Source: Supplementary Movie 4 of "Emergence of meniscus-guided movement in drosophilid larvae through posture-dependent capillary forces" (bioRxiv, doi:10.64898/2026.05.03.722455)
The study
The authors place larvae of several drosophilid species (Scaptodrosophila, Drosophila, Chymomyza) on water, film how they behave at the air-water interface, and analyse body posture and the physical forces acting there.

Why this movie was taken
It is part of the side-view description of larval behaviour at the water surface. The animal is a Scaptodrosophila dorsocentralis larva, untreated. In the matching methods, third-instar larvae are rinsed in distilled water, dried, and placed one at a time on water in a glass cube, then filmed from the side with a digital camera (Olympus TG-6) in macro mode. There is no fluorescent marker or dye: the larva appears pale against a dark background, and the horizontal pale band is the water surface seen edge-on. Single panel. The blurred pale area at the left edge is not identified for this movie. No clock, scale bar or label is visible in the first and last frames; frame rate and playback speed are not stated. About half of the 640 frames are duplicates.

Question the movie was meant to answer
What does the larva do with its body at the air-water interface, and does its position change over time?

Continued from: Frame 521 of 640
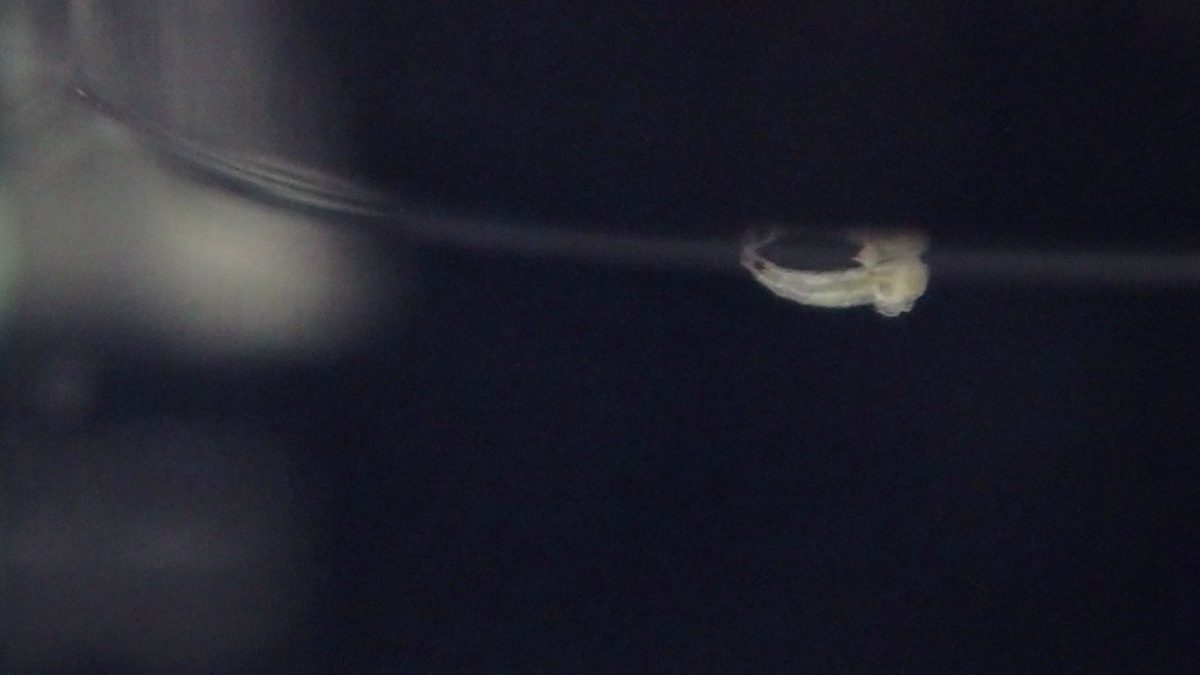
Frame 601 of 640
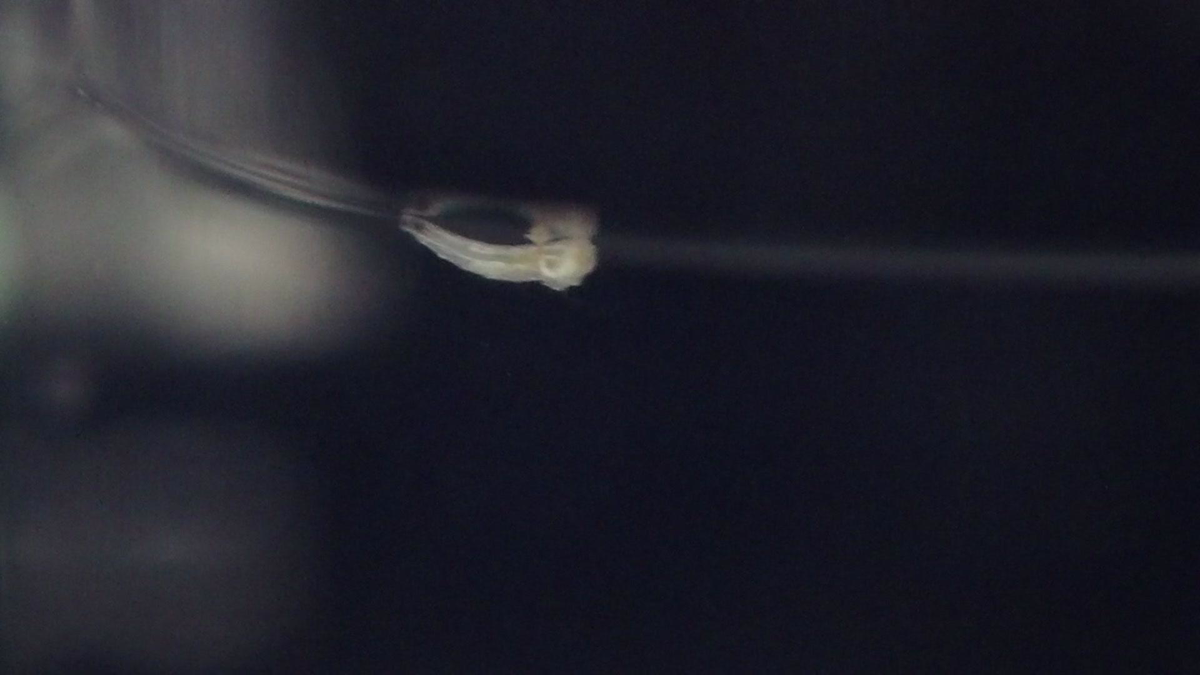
The larva is now being drawn up the meniscus: it accelerates as the surface steepens, its head lifts more than its rear, and the whole body tilts to follow the slope. Against a still background it covers nearly two folded body lengths head first, and its pace rises about two- to threefold, fastest at the end. Its head now sits at the foot of the steep part.

The larva shows no stroke or peristaltic wave. It keeps the bend, while its folded length grows only about 5%, through slight extension or turning. The spiracular stalk is not resolved, but the orange-brown mark at its place stays at surface level. Probably tonic muscle contraction maintains surface contacts that deform the water upward, and falling surface energy pays for both the climb and the drag. A current is now a weaker explanation, since surface flow should generally slow approaching a wall. The contact shape remains unresolved, so which end provides most of the pull is unknown. For a larva, such passive transport could offer a low-effort route to the water's edge.

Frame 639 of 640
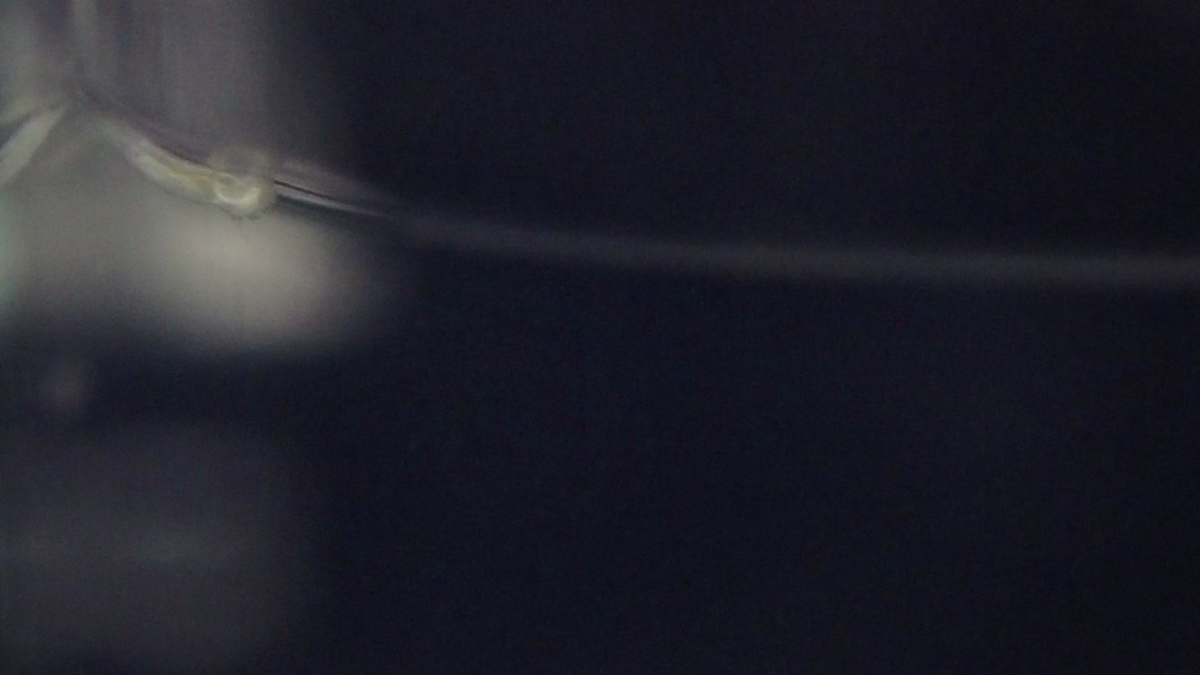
The larva completes the climb and comes to rest near the top of the meniscus, apparently at the wall. It surges about 1.6 folded body lengths head first, its pace rising smoothly to about one and a half times that at the start of the surge, and then its rear stops abruptly and holds still through the final few frames. A pale streak mirroring the larva appears beyond the meniscus crest as it arrives, probably its reflection in glass, so the structure ahead is very likely the wall.

The larva shows no stroke or peristaltic wave, so capillary pull remains the best explanation, with the surge expected where the slope is steepest. So sudden a halt at peak speed fits contact with the wall better than a gradual balance between capillary pull and weight.

The body tilts with the slope and the dark gap above it nearly closes, perhaps because its concave side now fits the curved surface. Head details and the spiracular stalk are obscured, so continued air access is unconfirmed, and the film ends before showing whether the larva grips or crawls out.

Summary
The larva changes its posture at the water surface, holds the new one, and is then carried to the wall. Its body is a pressurised tube bent by muscles; cuticle and spiracles contacting the interface probably let surface tension hold it up. It starts arched, back at the surface and both ends down (frame 1). It curls its head under its belly, hangs by what is very probably its spiracular stalk, then reverses the curl and doubles back over its tail (65–79), so that by frame 81 it is compact with its head near the stalk at the surface. By frame 161 the front segments have slid out along the surface toward the wall, leaving the body concave upward.

It keeps this bend, probably by tonic muscle contraction, and glides head first without visible strokes or peristaltic waves. It speeds up in every stretch measured against a still background: about 0.02 folded body lengths per 10 frames at 161–241, 0.04 at 241–321, 0.13 at 481–521, 0.2 at 521–601 and about 0.5 on the steep meniscus. Camera panning blurs the exact speed at 369–447, but the gap to a speck behind keeps widening, even when the camera nearly pauses. The larva stops abruptly near the top, apparently at the wall (633–639). Capillary attraction best explains the travel: a body that pulls the surface upward lowers surface energy by climbing a rising meniscus. Frame rate is unstated, so times are frame numbers.

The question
The larva replaces a downward-ended arch with an upward-concave bend that has its head at the surface and its stalk standing there behind it, then holds this bend (frames 1–161, then to 601). Its position does change: it glides slowly at first (161–321), then ever faster up the meniscus to the wall (to 633).

The movie answers both parts clearly as description. It answers only partly why the larva moves: acceleration with slope and the absence of strokes favour capillary pull, but water flow was not tracked and contact shape is unresolved. One animal, without a straight or immobilised comparison, cannot show that the bend causes the travel.

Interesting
First, the head points away from the eventual wall at frame 1 but toward it from about frame 81, and the larva achieves this by folding back over its tethered tail before the glide begins. The quick fold looks active, so passive turning by the meniscus is less likely; whether the larva senses surface slope or light, or the direction is chance, is open. Confidence in the reversal is high, in steering low. Film many larvae from above at varied wall distances, in darkness, and with dead larvae fixed in the bent posture.

Second, the stalk's tip stays at the surface while the body reshapes around it, and is briefly the only visible attachment. It may serve as both airway and flotation anchor, letting the rest of the body move freely. Confidence is moderate: the stalk is clear only until about frame 353, later leaving an orange-brown mark at the surface, and it is obscured at the end. Wet the spiracles with a trace of surfactant, or image the contact line closely.

Third, the bend persists with little change in length, suggesting tonic motor output instead of the rhythmic crawling pattern. Confidence is moderate; side view could hide small contractions. Image calcium in body-wall muscles, or silence motor neurons in a genetically tractable species that shows the same posture.

